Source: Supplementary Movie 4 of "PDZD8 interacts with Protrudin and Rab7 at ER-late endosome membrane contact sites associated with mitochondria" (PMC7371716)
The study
The authors investigate PDZD8, a transmembrane protein of the endoplasmic reticulum (ER) with a lipid-binding SMP domain, in cultured mammalian cells, asking which proteins and organelles it associates with.

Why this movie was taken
It follows three labels live by grazing incidence structured illumination microscopy (GI-SIM, super-resolution). Cells overexpress PDZD8-GFP (green), mCherry-WDR91 (magenta; WDR91 is an effector of the late endosomal GTPase Rab7) and BFP-Rab7, which has no colour label in the frames seen. OMM (white) is the mitochondrial outer membrane, probably Snap-OMM with a far-red SiR dye. The methods give COS-7 cells for GI-SIM; the text on this movie does not name the line. Single panel; the first frame shows only the PDZD8 channel, the last shows all three labelled colours. Printed clock 0 to 59 s, 1 frame per s; the file has more frames than time points, so some are repeats. Scale bar 1 µm.

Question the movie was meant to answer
Where are the mitochondria relative to the PDZD8 and WDR91 signals, and does this arrangement change over time?

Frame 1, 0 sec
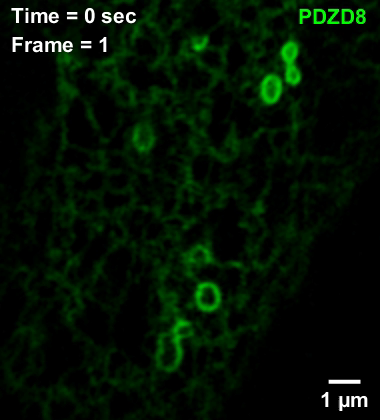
PDZD8 is anchored in the ER membrane and probably works here as a tether, holding the ER close to late endosomes while its SMP domain could carry lipid across the narrow gap. In mammalian cells, the ER spreads through the cytoplasm as a network of tubules and touches nearly every other organelle. Late endosomes carry GTP-bound Rab7, which recruits effectors such as WDR91; other work links PDZD8 to Rab7 and also to ER–mitochondria contacts. The experiment asks whether mitochondria come to these PDZD8- and WDR91-marked sites, and whether they stay.

At this moment PDZD8 is in two pools. A faint pool traces the ER meshwork across the thin cytoplasm, as expected for an ER membrane protein. A concentrated pool outlines about eight round or oval bodies, roughly 0.5 to 1 µm across, some touching in pairs. Their dim centres mean PDZD8 lies at the periphery, as it would if ER were wrapped around vesicles of late endosome size. Overexpressed Rab7 and PDZD8 probably exaggerate this enrichment. The rings differ in brightness, so PDZD8 loading seems uneven. WDR91 and mitochondria are not yet displayed, so the rings' identity and their mitochondrial neighbours remain open.

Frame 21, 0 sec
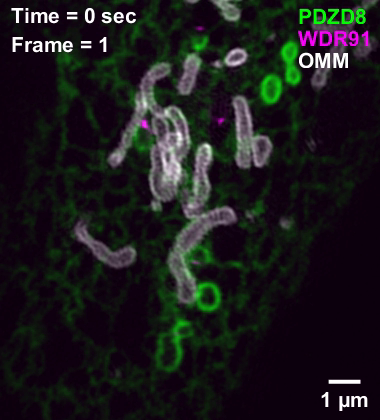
No time has passed: the same instant now includes WDR91 and the mitochondria, so the gain is in identity, not change. WDR91 occupies small patches instead of coating whole vesicles. The clearest patch caps one edge of a dim PDZD8 ring, weaker ones lie on or beside two other rings, and another spot has no obvious ring. WDR91 may therefore gather in a subdomain of the late endosome, but most rings, including the brightest, show little or none. Those rings could still carry Rab7, which is not displayed, so their late endosomal identity remains unproven.

The outer membrane label outlines mitochondrial tubules. The WDR91-capped ring sits between two of them, and one long mitochondrion passes a small, weakly WDR91-marked ring, its tip abutting a larger bright one. Such sites could be three-way ER–late endosome–mitochondrion junctions, consistent with PDZD8's known links. However, the lower pair and the brightest group lie apart from mitochondria, and crowding alone could produce some neighbours. Persistence over the coming seconds will be more telling.

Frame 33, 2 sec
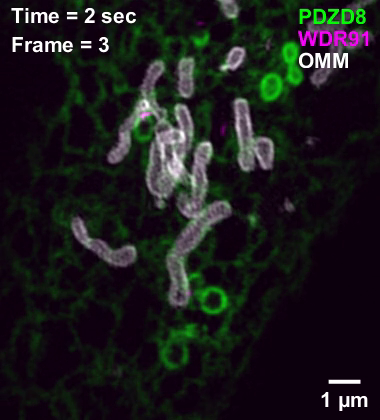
The WDR91-marked late endosome and its neighbouring mitochondria move as a loose group, while an unmarked ring drifts off its mitochondrion. The PDZD8 ring shifts about 0.3 µm and keeps its WDR91 cap, now a short arc on the edge facing the mitochondria. This supports WDR91 occupying a subdomain of that organelle. The ring sits in the fork between two mitochondrial arms, the cap against their meeting point.

There, the curved mitochondrion has narrowed to a thin strand beside the ring. ER contacts mark constriction sites in other work, so this could be local constriction, but stretching or tilting out of the thin illuminated layer could look the same; no division is visible.

Lower down, the long mitochondrion's tip and the large bright ring separate, leaving a gap of about 0.3 µm. The small ring has moved about 0.8 µm along the mitochondrion toward that tip, and a WDR91 spot runs the same way, clear at 1 s and faint at the tip by 2 s, so this late endosome probably slides along the mitochondrion. Strong PDZD8 enrichment alone does not hold the bright ring in place, although two seconds cannot establish lasting attachment at the capped ring.

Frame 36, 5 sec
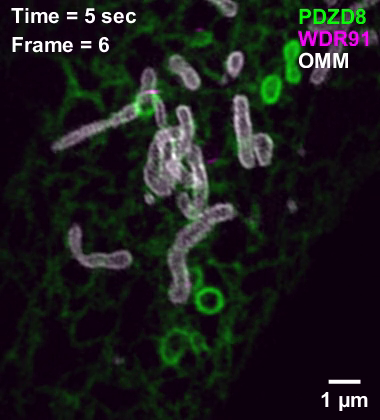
The mitochondrion beside the WDR91-capped organelle is being pulled and reshaped, yet their association holds. From about 3 s, its free arm swings away from the cluster, then straightens into a longer, thinner tubule, its tip travelling nearly 2 µm. A motor probably hauls the tip along a microtubule, although neither is labelled. Meanwhile the PDZD8 ring moves about 0.7 µm in a different direction from the tip, remaining where the mitochondrial arms converge. Its WDR91 patch stays on the leading, mitochondrion-facing side. Shared movement makes a physical link more plausible than chance crowding, but five seconds cannot show whether PDZD8 or WDR91 supplies it.

The thin strand noted at 2 s now has two resolved outer membrane walls, so it was more likely stretched or tilted than committed to division. Below, the bright ring lies close to the mitochondrial tip again with no clear WDR91 patch, so proximity does not require visible WDR91. Another WDR91 patch moves about 1 µm without a PDZD8 ring, showing that strong enrichment of the two can separate.

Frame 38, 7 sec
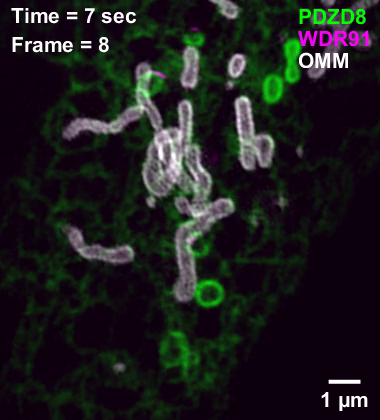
The capped late endosome stays with its mitochondrion but slides along it, so the link, if there is one, lets the contact shift. The PDZD8 ring moves about 0.6 µm out of the fork onto the short upper arm, exposing the continuous branch point beneath. Its WDR91 arc now extends away from that arm, so the cap is not fixed toward the mitochondrion as I suggested earlier. Meanwhile the stretched arm shortens and becomes wavy, its tip drawing back about 0.6 µm, probably because the pulling force eased.

Below, a small PDZD8 ring, probably the one tracked earlier, nestles into the long mitochondrion's bend, about 1 µm from its tip. A WDR91 spot appears on the mitochondrial side at 6 s and fades by 7 s, while the bend sharpens. Above, a short mitochondrion swings end-on to another ring, whose WDR91 lies on the far side. Mitochondria thus meet WDR91-marked organelles repeatedly, but WDR91 need not lie at the contact face. The bright ring with no clear WDR91 also stays beside the mitochondrial tip.

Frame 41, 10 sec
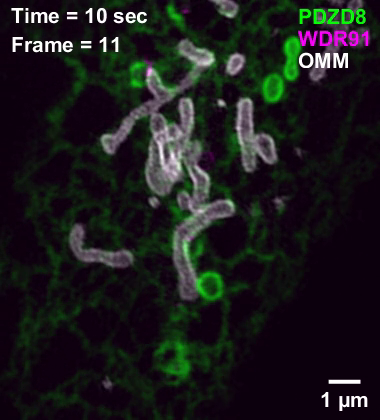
The branched mitochondrion beside the WDR91-capped late endosome is hauled in a new direction, yet the two stay together. By 8 s a thin tubule emerges at its fork, away from the PDZD8 ring, and then advances at roughly 0.8 to 1 µm/s, fast enough for a microtubule motor. It may be a new branch or the redirected lower arm. The opposite arm trails behind, its tip moving about 1.4 µm inward by 10 s. The tubule reaches a short mitochondrion, which bends where they meet; contact is clear, fusion is not.

The capped ring meanwhile slides to the upper arm's tip. Its WDR91 patch shifts around the rim and ends between ring and mitochondrion, so either the organelle rolls or the patch moves.

The short mitochondrion loses its WDR91-marked ring, showing that contacts can be brief. Below, both PDZD8 rings stay with the long mitochondrion, although the bend's WDR91 spot, which I said had faded, returns at 8 s before dimming.

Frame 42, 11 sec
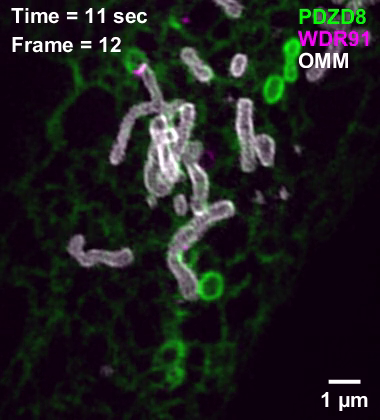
The thin tubule's link to the short mitochondrion was brief and shows no sign of fusion: within one second it is gone, leaving a dim stub beside the fork, while the short mitochondrion springs straight. The tubule probably lost its pull or attachment and recoiled, although part of it could have left the thin illuminated layer.

The capped late endosome does not follow that recoil. The PDZD8 ring moves about 0.5 µm outward, and the upper arm lengthens and straightens behind it, with a brighter WDR91 patch at the junction. The two may be mechanically coupled, the endosome drawing out the tip, but a motor on the mitochondrion would look similar.

Another mitochondrion, whose base rests on the long one, is losing a small piece about 0.6 µm long. The piece hung from that base by a thin outer membrane link until 10 s, and by 11 s the link has faded as a gap opens. This could be fission, but two abutting mitochondria could part in the same way. No PDZD8 ring or WDR91 patch lies at the parting site.

Below, the long mitochondrion bends more sharply around the small PDZD8 ring, and the WDR91 spot reappears there. The bright ring with no clear WDR91 remains at its tip.

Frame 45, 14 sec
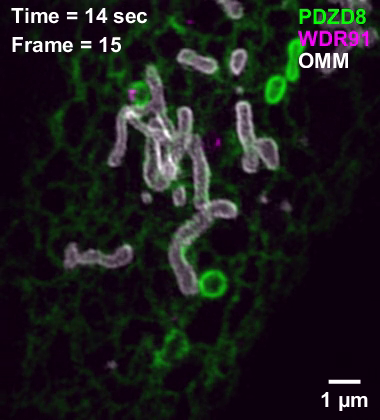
The WDR91-capped late endosome slides back along its mitochondrion, about 1 µm from the upper arm's tip toward its base, without carrying the tip along. The arm stays extended after the PDZD8 ring leaves its end, which weakens my suggestion that the endosome was drawing it out. The WDR91 patch switches between 11 and 12 s from the mitochondrial junction to the far rim and stays on that side, so WDR91 is probably not what holds this contact.

By 13 s the mitochondrial fork broadens and a gap opens beneath it; the side arm kinks into a sharp corner. The ring settles between them by 14 s. This could be branch remodelling or overlapping tubules sliding apart; neither fission nor fusion is clear there. The small piece that was parting from the neighbouring mitochondrion is now fully separate, with a dark gap of roughly 0.3 to 0.4 µm.

Another late endosome, faintly ringed by WDR91, gains a brighter spot facing away from the nearby mitochondria, consistent with WDR91 clustering into a subdomain. Below, the bend's WDR91 spot is lost by 14 s as the bend relaxes, while the bright PDZD8 ring remains at the mitochondrial tip.

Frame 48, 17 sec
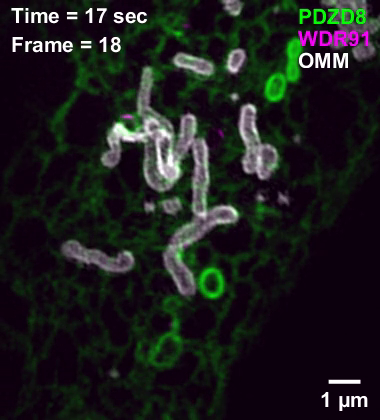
The WDR91-capped late endosome leaves one mitochondrial surface for another without losing contact with the branched network. Its PDZD8 ring travels about 1 µm from the upper arm into the crook of the kinked side arm. As it settles there, the kink puts out a thin spike, barely a bud at 15 s, about 1 µm long at 16 s and gone by 17 s. A motor probably drew out this membrane and then let go, although motors are unlabelled. The side arm then crumples, its free end shortening and rounding up; its brighter outer membrane signal probably reflects folding or overlap. Fission is not evident.

The WDR91 patch touches the spike at 16 s, but by 17 s forms a flat arc facing away from the mitochondrion beneath, further evidence that it need not be at the interface.

Below, a narrow gap opens between the bright PDZD8 ring and the mitochondrial tip, while PDZD8 persists in the bend. Farther away, another PDZD8 ring becomes better defined with no mitochondrion alongside, so this enrichment does not require one.

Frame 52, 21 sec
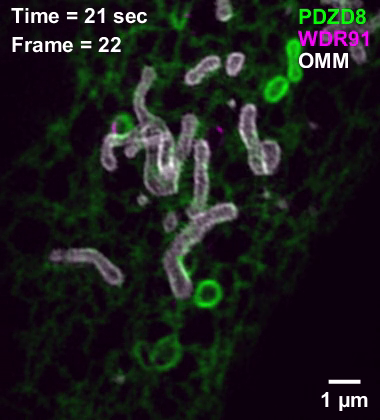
The WDR91-capped late endosome stays seated on its mitochondrion while its WDR91 patch moves around it. The PDZD8 ring shifts only about 0.2 µm, but the patch stays opposite the mitochondrion until 18 s, then moves through roughly a quarter turn, reaching the flank near the kink by 21 s. Either the organelle rolls in place or the domain moves within its membrane; in both cases the contact outlasts the patch's change of position.

Beneath it, the crumpled side arm opens out: its outer membrane signal dims as the overlap lessens, and a short blunt bud, about 0.5 µm, projects on the side away from the ring. No fission is evident there. The other, faintly ringed WDR91 organelle keeps its patch facing away from the nearest mitochondria.

The small detached mitochondrion touches its former base again at 18 to 20 s, with a linking signal as strong as before it parted, and leaves once more by 21 s. Mere contact can therefore look like a link, which weakens the case for fission at 11 s.

Below, the bright PDZD8 ring alternately nears and leaves the mitochondrial tip, while PDZD8 in the bend now lines the mitochondrial flank as a strip. A second PDZD8 loop appears beside the lowest ring, far from any mitochondrion; it could be another wrapped vesicle or simply an ER loop.

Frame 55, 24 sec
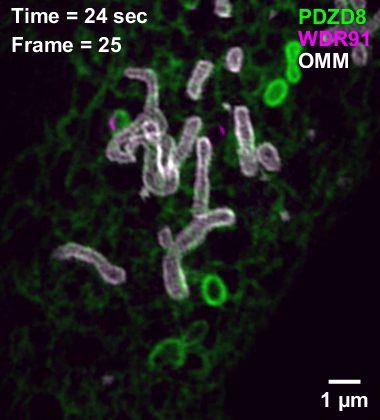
The WDR91-capped late endosome keeps its contact while the mitochondrion is remodelled around it. The PDZD8 ring moves only about 0.2 µm and its WDR91 patch stays on the flank, but the side arm beneath folds over and its free end curls inward into a hook by 24 s. Between 22 and 23 s the upper arm's tip bends sideways and tapers, travelling about 0.7 µm, probably under motor pull. The ring does not follow, so this arm moves independently of the endosome.

Below, the long mitochondrion narrows at its bend as the small detached mitochondrion comes alongside. PDZD8 fades from this flank, so early fission marked by ER contact is possible, but overlap could look similar and no separation is clear. The bright PDZD8 ring ends about 0.4 µm from the mitochondrion.

The lowest ring's companion loop vanishes by 22 s, and new thin loops appear on its other side by 24 s, favouring remodelling ER over a second wrapped vesicle.

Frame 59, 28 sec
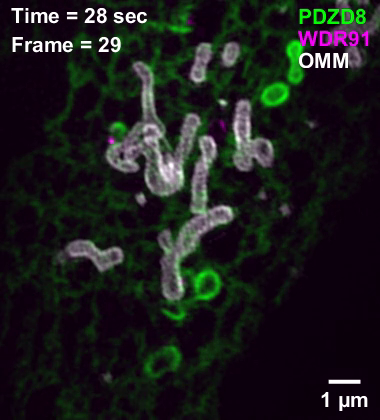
The WDR91-capped late endosome holds its place while its WDR91 domain sweeps across it. The PDZD8 ring moves only about 0.2 µm, but the patch leaves the flank, lies over the ring's face at 26 s and by 28 s is a compact spot at the edge nearest the hooked mitochondrial arm. This path fits rolling or a mobile domain, and again the contact persists regardless. The upper arm's bent tip straightens by 28 s, probably as a pull is released.

Next to the other, faintly ringed WDR91 organelle, a mitochondrial end swells above a narrow neck from 27 s. WDR91 still faces away, so constriction or twisting is possible, without visible division.

Below, the narrowed bend stays continuous, weakening the fission suggestion at 24 s. A thin PDZD8 loop separates from the lowest ring, and an arc, probably the same structure, appears beneath the mitochondrial tip by 28 s. That mobility revives a small wrapped vesicle as an alternative to ER remodelling.

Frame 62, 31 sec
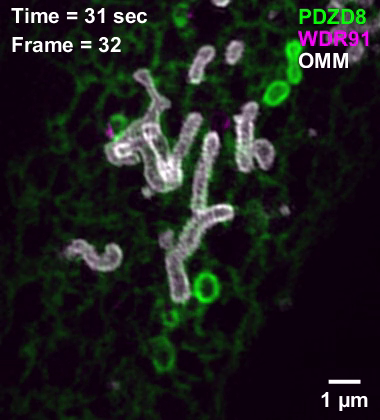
The WDR91-capped late endosome stays at its mitochondrial arm even as that arm folds up. Its PDZD8 ring shifts less than 0.2 µm, and by 31 s PDZD8 also lines the interface as a short strip. The WDR91 spot spreads into an arc on the outer flank, then returns to the corner beside the mitochondrion, while the hook closes into a compact loop. Between 30 and 31 s the upper arm is abruptly kinked, probably by a sideways pull that the ring does not share.

At the margin of the view, PDZD8 forms a ring with a WDR91 spot about 1 µm from the nearest visible mitochondrion, so the two can pair without one.

The mitochondrial swelling noted at 28 s smooths into an even tubule, favouring twisting over constriction. Its base joins the long mitochondrion, which now bends there; fusion is possible, but tight apposition would look similar. Below, the mitochondrial tip nears the bright ring again, and the thin PDZD8 arc closes into a small ring, supporting a wrapped vesicle.

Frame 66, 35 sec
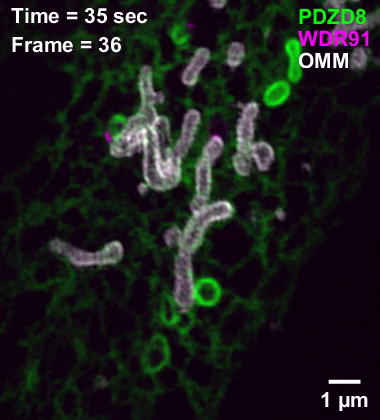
The two WDR91-marked late endosomes stay at mitochondria, and one now has its WDR91 at the contact face. The faintly ringed organelle kept its patch facing away until 32 s. The patch fades, then by 35 s a bright one lies against the mitochondrial tip. Meanwhile, that tip again becomes a swollen end above a narrow neck, so I dismissed constriction too readily at 31 s. Early fission is plausible, but no gap is visible and twisting remains possible. The mitochondrion on the organelle's other side also forms a rounded end behind a shallow constriction, without visible WDR91 beside it, so constriction need not involve WDR91.

The capped PDZD8 ring moves about 0.6 µm outward by 34 s, with the folded arm opening toward it, then both return, supporting mechanical coupling. Its WDR91 patch jumps to the far rim at 32 s and returns beside the arm.

The upper arm's kink extends as a thin spike, about 0.9 µm long at 32 s, then recoils to a stub, probably a brief motor pull. Below, a WDR91 spot appears at the long mitochondrion's tip at 32 s, and a small PDZD8 ring takes shape there by 35 s with faint WDR91 on the edge touching the tip. The bright PDZD8 ring stays against the same mitochondrion without WDR91 of its own.

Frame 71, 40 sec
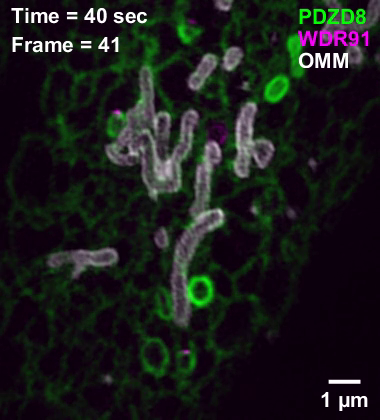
A small WDR91-capped PDZD8 ring leaves a mitochondrion and keeps its cap, making it more likely to be ER wrapped around a late endosome. At 36 s its WDR91 still lies within about 0.2 µm of the long mitochondrion's tip; the ring then moves about 1 µm away by 38 s and settles beside the lowest ring. The WDR91 stays on the rim facing the mitochondrion and is brightest at 40 s, about 0.8 µm short of contact, so this domain does not need to touch a mitochondrion to persist.

The faintly ringed WDR91 organelle keeps its bright contact patch only until 36 s, then backs off at 37 s and returns to the tip by 40 s as a more even ring. The tip's neck persists without separation. The rounded end on the other neighbouring mitochondrion smooths into a more even tubule, so that constriction reversed.

The capped PDZD8 ring stays by the folded arm as its WDR91 crosses from the outer flank to the upper rim. The bright ring without clear WDR91 also keeps its mitochondrial contact while the tip extends about 0.5 µm past it, so contact still does not track WDR91 position.

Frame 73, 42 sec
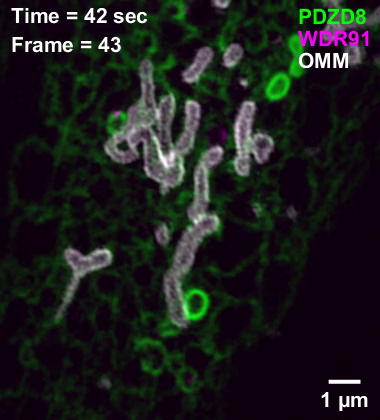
A mitochondrion well away from the PDZD8 rings and WDR91 patches extends a membrane tubule, so this kind of reshaping needs neither nearby. Its side stub lengthens steadily, the tip advancing about 1.5 µm in 2 s and thinning as it goes, a speed that fits microtubule motor pulling. The arm beside it shortens by about 0.5 µm and turns up into a blunt limb, as if its membrane were drawn toward the new branch.

The bright PDZD8 ring slides about 0.5 µm toward the long mitochondrion's tip and stays pressed against its flank as that mitochondrion kinks, again without clear WDR91. The small ring beside the lowest one moves about 0.6 µm farther away and its WDR91 spot fades to a trace, so that recruitment was brief or the spot left focus. The capped ring holds its place, its WDR91 still on the upper rim.

The neighbouring mitochondrion's base now shows its own rounded outline against the long one, favouring apposition over the fusion considered at 31 s.

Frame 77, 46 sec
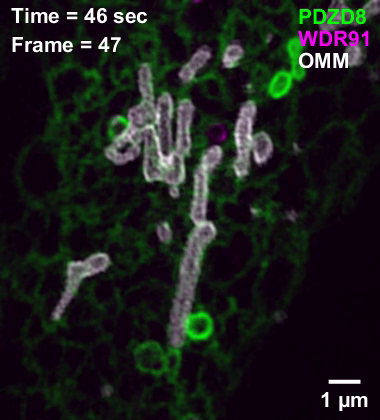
The bright PDZD8 ring and the long mitochondrion's tip both advance about 0.7 µm, though not in lockstep. The tip extends first; a gap opens as the ring follows at 44 s, then contact returns while the mitochondrion kinks at 45 s and straightens by 46 s. This suggests a loose, re-forming contact, or two cargoes sharing a route, still without clear WDR91.

A small outer-membrane sphere, about 0.3 µm across, slides along the base of the branched mitochondrion. It looks like a blunt bud while it touches the base at 42 and 43 s, stands free at 44 and 45 s, and touches again at 46 s. The sphere has hovered beneath this mitochondrion since the start and was already separate until 39 s, so this is repeated contact and not a new bud being shed. It may be a mitochondrial fragment or a mitochondrial-derived vesicle. No PDZD8 ring or WDR91 patch lies there.

The capped ring stays at its arm while its WDR91 fades below detection by 46 s, so contact outlasts visible WDR91. The other WDR91 organelle dims at 43 s, then regains a more even ring near its tip.

The distant stretched tubule stops advancing and thickens as the blunt limb shrinks, probably drawing membrane from it.

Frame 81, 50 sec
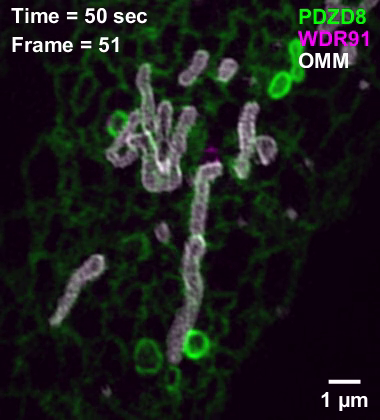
The bright PDZD8-wrapped organelle and the long mitochondrion's tip now travel together, each advancing about 0.5 to 0.6 µm while staying in contact, so their association looks firmer than the loose one I described at 46 s. The small PDZD8 ring ahead separates from the lowest ring and moves the same way, whereas the lowest ring barely shifts, so a shared route remains an alternative to tethering. As the long mitochondrion advances, its trailing end slides beneath the base of the neighbouring mitochondrion, so from 47 s the two meet end to end, with a narrow waist between them.

The neighbouring mitochondrion withdraws its upper end by about 0.5 µm, and the WDR91 organelle follows. Its even ring becomes separate spots, one against the tip at 49 s, as that tip bends sideways. The link may be mechanical, with WDR91 clustering again.

The capped ring stays at its folded arm, with perhaps a trace of WDR91 on the outer rim. The small sphere is lost from beneath the branched mitochondrion at 47 s, probably because it moves aside or out of the illuminated layer.

The distant tubule's corner smooths and its thin limb widens, consistent with membrane redistributing after the pull eased.

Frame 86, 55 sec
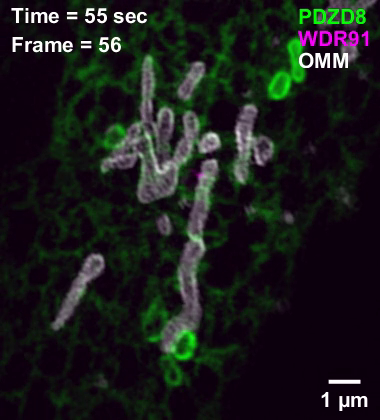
A small mitochondrion is delivered to the WDR91 organelle, bringing mitochondria to both sides of it. It travels about 2 µm in the first 2 s, a speed that fits a microtubule motor, then stops there. As it arrives, WDR91 concentrates on the edge facing it. The organelle then moves about 0.7 µm from the neighbouring mitochondrion's tip to its flank as that tip straightens, and by 55 s a WDR91 spot lies against the flank. The order is suggestive, but this domain's repeated repositioning makes coincidence plausible.

The bright PDZD8 ring and the long mitochondrion's tip advance slightly until about 52 s, then reverse together; the tip bends and the ring partly overlaps it, strengthening the case for coupling. A PDZD8-rich strand now crosses the waist where the long and neighbouring mitochondria meet end to end. These were two distinct mitochondria before, so the strand marks a place where ER, and perhaps tethering, sits between them rather than a division site; fusion is not evident.

The lowest PDZD8 ring turns angular and collapses into an irregular loop, so it may be ER rather than a wrapped vesicle. The capped ring stays at its arm, WDR91 reappearing only briefly at 51 s.

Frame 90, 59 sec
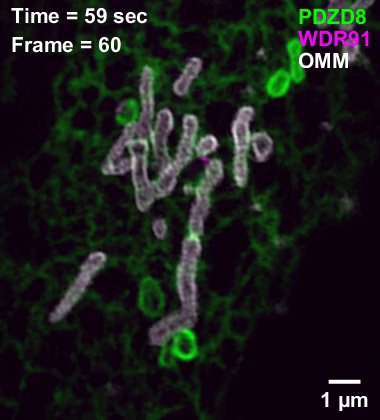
The WDR91-capped late endosome finally leaves its place on the folded arm but stays with the same branched mitochondrion. Its PDZD8 ring moves about 0.8 µm into the angle beside the upper arm, and faint WDR91 returns on the rim facing away, so the contact again slides without WDR91 at its face. The folded arm opens into a loop, and the broad base narrows to a V, through either membrane remodelling or tubules sliding apart.

The other WDR91 spot moves about 0.5 µm from the flank into the gap between the neighbouring mitochondrion's tip and the small mitochondrion as that tip bends, so one domain can sit near two mitochondria. PDZD8 persists at the end-to-end junction below, where the waist remains and neither fusion nor parting is seen.

The bright PDZD8 ring remains against the long mitochondrion, at its bend, while the tip swings about 0.4 µm away. The collapsed PDZD8 loop reopens as a smooth oval and moves off, so a deformable wrapped vesicle is again plausible, contrary to my 55 s reading. Over the minute, these associations often persist but keep shifting.

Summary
PDZD8 sits in the ER membrane, where its SMP domain could carry lipid to an apposed organelle and its C-terminal coiled coil binds active Rab7 on late endosomes (PMC8458453). Overexpressed PDZD8 traces the ER network and concentrates as rings, probably ER wrapped around Rab7-positive late endosomes. Rab7 is not shown here, but in the study's companion movies full-length PDZD8 rings coincide with Rab7, whereas PDZD8 lacking the coiled coil stays in the ER network without enrichment at Rab7 vesicles. WDR91 forms small patches on only some of these organelles.

The main WDR91-capped ring lies in a mitochondrial fork at 0–5 s and slides along the upper arm to its tip by 10 s. It returns to a side arm by 17 s, stays there while that arm folds, and moves into a neighbouring angle by 59 s. Its patch wanders around the rim and fades at times. The brightest mitochondrion-associated ring leaves the long mitochondrion's tip by up to 0.4 µm and rejoins it until about 31 s. It then stays almost continuously in contact, advancing with the tip at 46–50 s and lying at the mitochondrion's bend at 59 s. Mitochondria meanwhile bend, extend and recoil, probably under motor pull. One small mitochondrion parts from a neighbour at 11–12 s, possibly by fission, but no fission or fusion is confirmed.

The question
The movie answers partly. Mitochondria often lie directly beside PDZD8- and WDR91-marked late endosomes, and these associations can last tens of seconds while sliding. The capped ring shows this best (10, 24, 40 and 59 s). The WDR91 patch faces the mitochondrion at 10 s but away from it at 24 and 40 s, so it need not mark the contact face. Association is not universal: the bright upper group shows no mitochondrial contact in the visible part of the field, although one mitochondrion lies about 0.5 µm away at first. A small WDR91-capped ring leaves a mitochondrial tip at 36–40 s, and the WDR91 patch of a third organelle is never within 0.5 µm of a mitochondrion. The patches of the two mitochondrion-associated organelles lie within 0.5 µm in over 90% of detections, but so do about 65–90% of points in their crowded surroundings. Persistence and shared movement therefore support tethering better than proximity does. Common tracks and overexpression remain alternatives, and the movie cannot show which protein holds the contact.

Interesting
1. The WDR91 patch circulates around the capped organelle (17–31 s). The organelle may roll, or a WDR91 domain may move within its membrane. The movement is clear, the mechanism is not. Fast three-dimensional imaging with a second fixed mark on the endosome would separate them.

2. PDZD8 and WDR91 enrichment differ between organelles: the brightest rings lack clear WDR91, while the second WDR91 organelle has little PDZD8 (40 s). They may represent different maturation stages, or ER wrapping may limit WDR91 loading. I am moderately sure of the pattern, from few organelles. Imaging endogenously tagged PDZD8, WDR91 and Rab7, with PDZD8 depletion, would test this.

3. Mitochondria part and meet without a WDR91 organelle at the site. The small one that separates at 11–12 s touches its neighbour again at 18–20 s and has neither a PDZD8 ring nor a WDR91 patch at the parting site, although other work places ER–lysosome–mitochondrion contacts at division sites (PMC8429648). A PDZD8-rich strand does cross the waist where two distinct mitochondria meet end to end (51–59 s), which could be a tethered or pre-fusion contact, or chance overlap. Longer imaging with Drp1, mitofusin and a matrix marker would help.

